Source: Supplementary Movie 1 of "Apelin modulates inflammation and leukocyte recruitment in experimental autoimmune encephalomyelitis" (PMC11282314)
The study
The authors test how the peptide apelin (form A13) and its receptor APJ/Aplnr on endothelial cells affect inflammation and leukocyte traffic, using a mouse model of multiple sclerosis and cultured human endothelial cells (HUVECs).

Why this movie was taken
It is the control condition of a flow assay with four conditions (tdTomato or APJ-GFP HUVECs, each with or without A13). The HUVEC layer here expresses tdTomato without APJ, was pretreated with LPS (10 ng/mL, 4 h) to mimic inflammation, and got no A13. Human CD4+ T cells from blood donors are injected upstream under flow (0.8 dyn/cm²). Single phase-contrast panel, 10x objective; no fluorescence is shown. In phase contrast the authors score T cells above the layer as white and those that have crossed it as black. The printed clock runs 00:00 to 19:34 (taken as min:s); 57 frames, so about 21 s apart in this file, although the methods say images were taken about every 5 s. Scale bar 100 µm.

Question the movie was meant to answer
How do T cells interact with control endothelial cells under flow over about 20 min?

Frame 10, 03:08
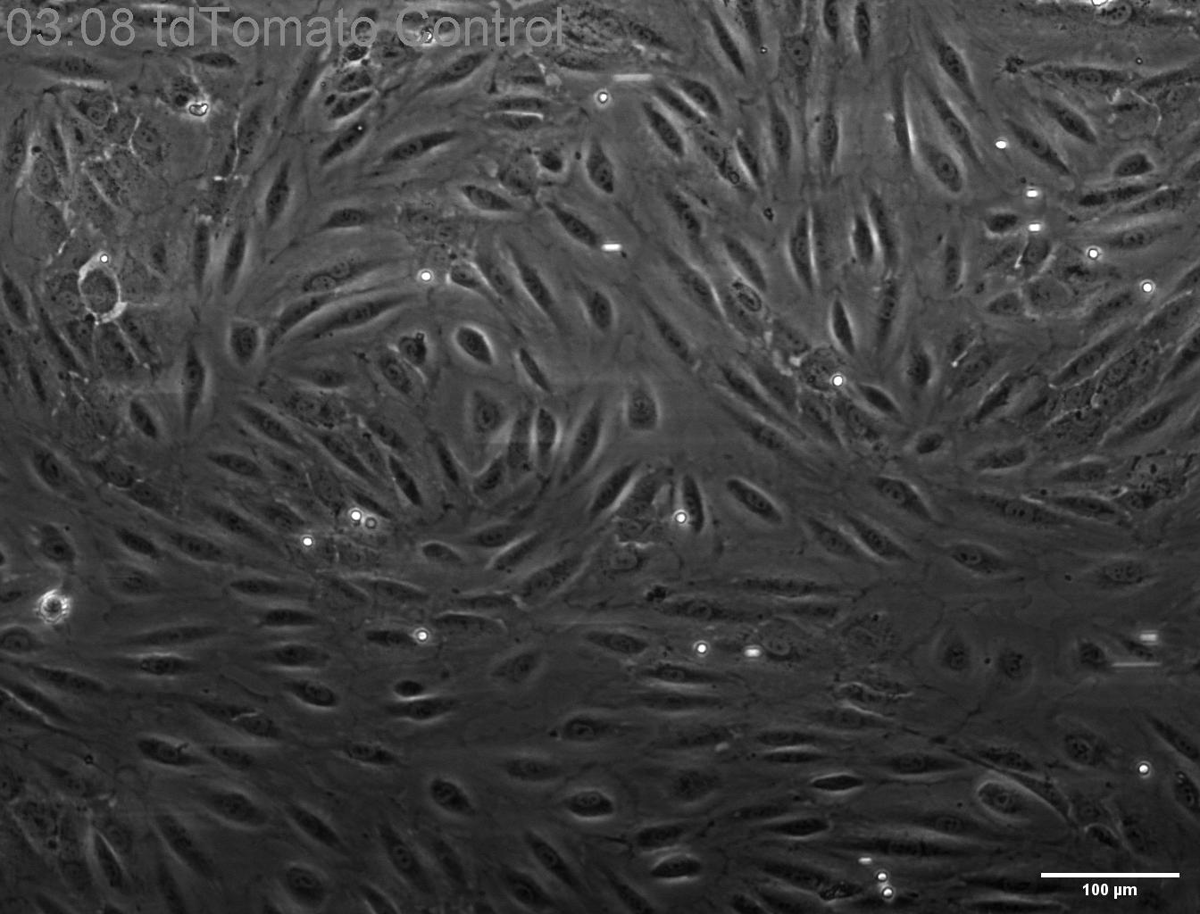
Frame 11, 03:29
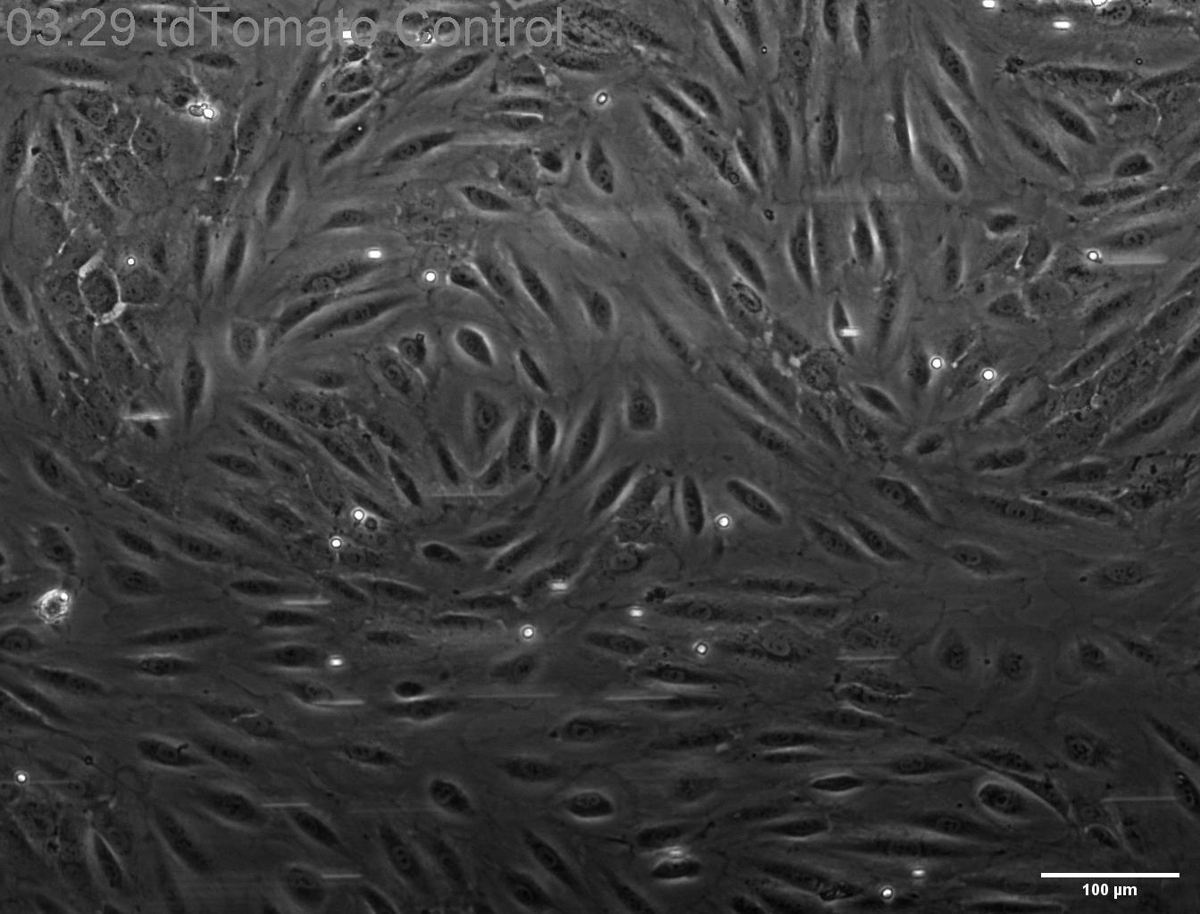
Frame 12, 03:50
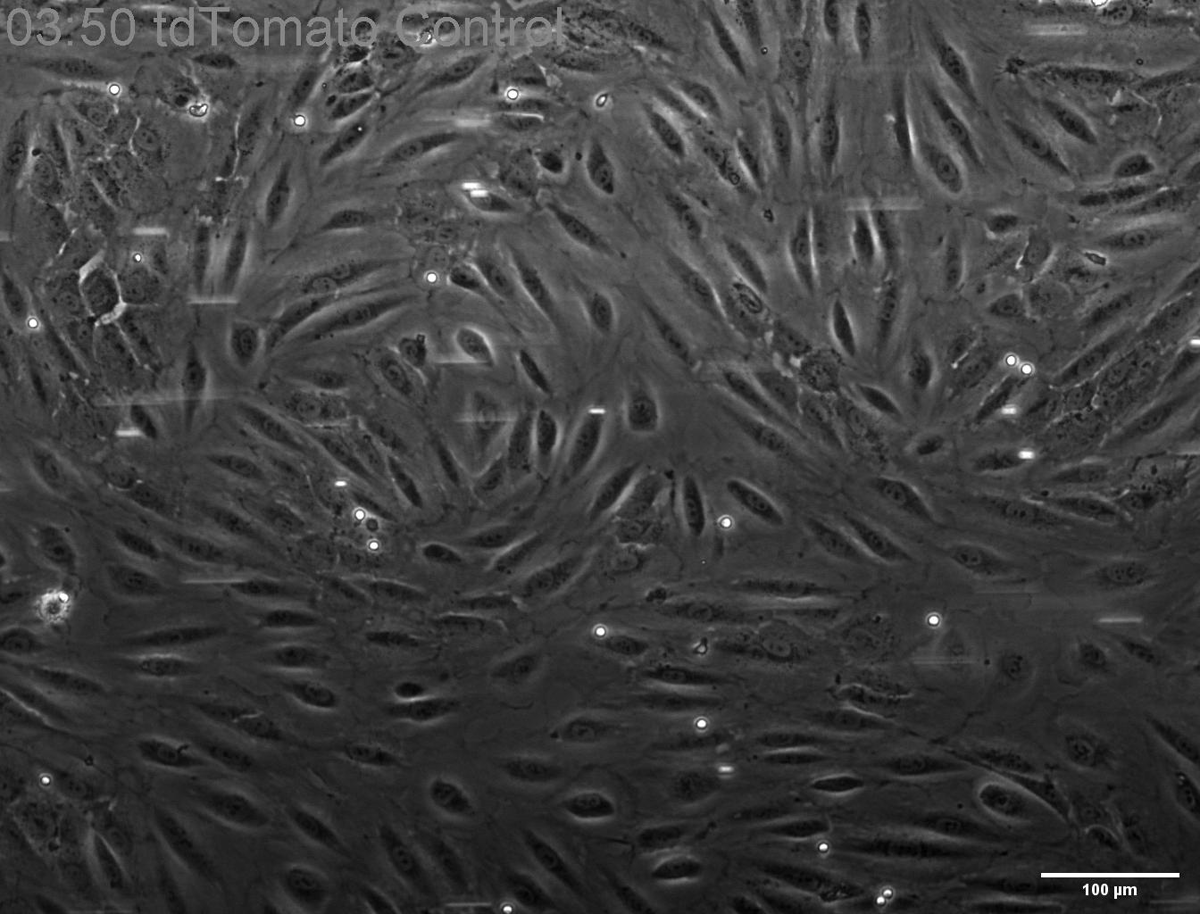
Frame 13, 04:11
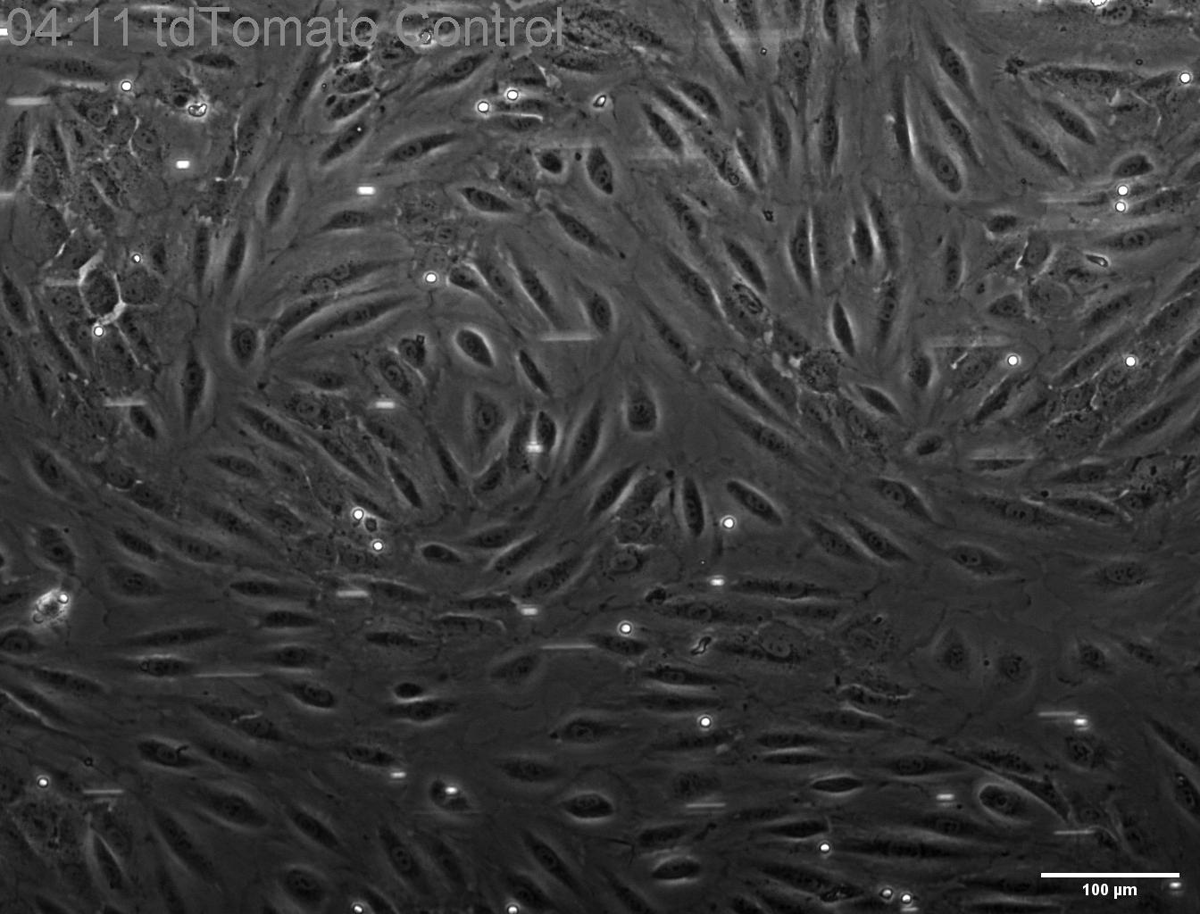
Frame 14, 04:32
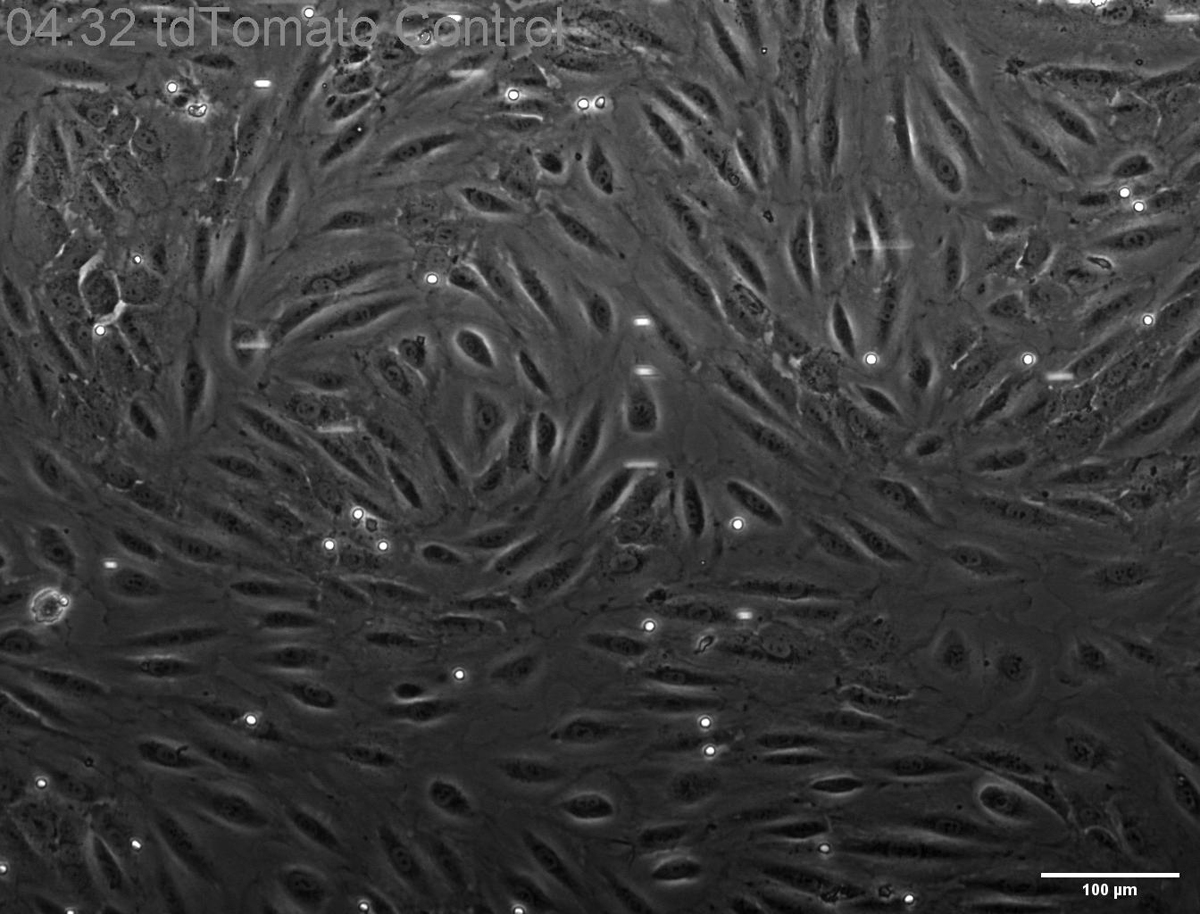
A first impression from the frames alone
The densest T cell cluster sits where endothelium later turns granular and collapses. T cells gather on this patch from 03:08. By about 06:38-07:41 several lie spread side by side. The endothelial cell beside them shows dark granules around 12:13, is densely granular by 14:40 and is a bright, bubbly remnant by 15:43-16:46. Either a pre-stressed endothelial cell displays more adhesive ligands and attracts T cells before it looks sick, or the T cell load damages it. Bright debris-like texture at this spot before T cells arrive favours pre-existing stress. The centre cell became granular with no T cell on it, so T cells are not required for this kind of decline. The order (cluster about 9 min before granules) is visible; the causal direction is inference and one patch may be chance.

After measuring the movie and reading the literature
Collapse beside T cell cluster: no proven link
One blood-vessel lining cell shrivels beside a busy group of T cells, but 9 of 11 cells that shrivelled or turned granular across four movies had almost no rounded T cell contact beforehand, so the pairing may be chance, though a weak link cannot be excluded.

Limits first: causation needs a death reporter, a T cell-free LPS control and replicate fields, none available here, and some of my own association tests came out against pure coincidence.

The movie shows CD4+ T cells flowing over LPS-treated endothelial cells. The first reader saw the densest T cell group sit where an endothelial cell later collapses. The sequence is real. T cells arrest left of centre from about 03:00 and several spread by about 07:00. A cell on the lower-left border of the group gains granules at about 12:00 (grains 4 to 15 between f34 and f40; adjacent patches change by 3 or less), retracts between 15:22 and 15:43, and becomes a bubbly remnant. The spot is densest early, but not by every measure. The cell was not more granular than neighbours beforehand, so visible pre-existing stress is not supported; its granules begin at the corner where a T cell squeezes in.

Is it a pattern? I found 11 granulating or collapsing endothelial cells in four movies. Nine of 11 had two or fewer rounded T cell-frames nearby before onset; three had none. Two, both in this movie, had lasting contact, one with edge blobs before or as its T cell came. Of 10 other usable T cell hot spots, none was followed by collapse, though most hold one or two T cells.

Occupancy tests are less clean. Against control cells at 50 px, p is 0.16 for all 11 and 0.27 without the cell that prompted the idea. But all averages lean towards more T cells. With random positions, four of eight settings for all 11 give p<0.05 (lowest 0.012); with control cells two of eight do (lowest 0.020), one of eight without the prompting cell, and none for clear cases without it. The settings overlap, are uncorrected, and the strongest count dark pixels that may be the dying cells' own granules. Power to see a 20% contribution is only 0.30. A weak neighbourhood link remains possible.

The source paper reports adhesion, crawling and crossing route; in Fig. 5, Supplementary Fig. 17 and the passages searched I found no endothelial death in this assay. Leukocyte hot spots on HUVEC are known for neutrophils, LPS-induced HUVEC apoptosis is known (abstracts), and apoptotic endothelium is stickier for stem cells. What would be new, hot-spot cells dying later, is not established. Coincidence remains my best reading, at about 65% (inference).

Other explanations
T cell crossing or load triggers this cell (about 15%). For: minutes of contact; granules start at the corner where a T cell enters (f33-36); a second cell (525,85) has a seated T cell from f12 and breaks up about f27-34: 2 of 11. Against: that second cell has dark blobs at its edge in f2-f12, before or as the T cell arrives; 0 of 10 other hot spots collapse.
Stressed endothelium or its neighbourhood attracts T cells (about 15%). For: the lean in checks is strongest at 70 px, a neighbourhood rather than contact scale; dying endothelium is stickier for stem cells (PMC3771880); T cell sites in Movie 3 were on more granular endothelium (p 0.022, uncorrected). Against: no excess granularity in the key cell before f35; texture link absent in 3 of 4 movies (p 0.26, 0.30, 0.66); already-granular Movie 3 cells had 0 and 2 rounded T cell-frames.
Artefact (about 5%): crossed T cells, drift or focus taken for endothelial granules. Explains some black bodies, not the border retraction at f46.

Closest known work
PMC9827561 (opened by passages), nearest: flow assay on TNF-treated HUVEC; neutrophils use hot spots set by uneven ICAM-1. Same: uneven arrest on some cells. Differs: neutrophils; no keyword match for apoptosis or cell death. Left as new: only the question whether hot-spot cells later die, which these movies do not settle.
PMC8437435 (opened by passages): neutrophils prefer junctional membrane protrusions; no match for apoptosis or dying cells.
PMC3771880 (opened by passages): apoptotic endothelium more adhesive for mesenchymal stem cells; different adhering cell.
PMC4961818, PMC4131137, PMC6975083 (not opened; abstract openings): LPS-induced HUVEC apoptosis.
PMC7858588 (not opened; abstract opening): macrophages enhance LPS-induced HUVEC apoptosis; different leukocyte.

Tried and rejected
Dark-texture detector picked up crossed T cells; local-extrema detector plus eye inspection recovers visible cases (main A, C; Movie 2 614,380; Movie 4 1063,399 and 401,701) but missed the centre cell in its top 12. Rounded T cell counts miss spread cells: they put the key cell at the top 15%, halo area at the top 8%; the second cell (525,85) was in the top 5% by rounded count and 19% by halo. My first version rested on one radius (p 0.10) and called the link 'not supported'; repeating it over four radii, with dark T cells added, gave several p<0.05, so I weakened that verdict. Control cells and removal of the prompting cell reduced but did not abolish the lean. First version also overstated the hot-spot check: it included two non-T cell objects and one unreadable group. Events were chosen by eye, unblinded; D, G, J, K are uncertain (left edge, or abnormal early). Control cells are automatic dark spots, not segmented cells. Not possible here: death reporter, T cell-free LPS control, replicate fields. No direct match in searches.

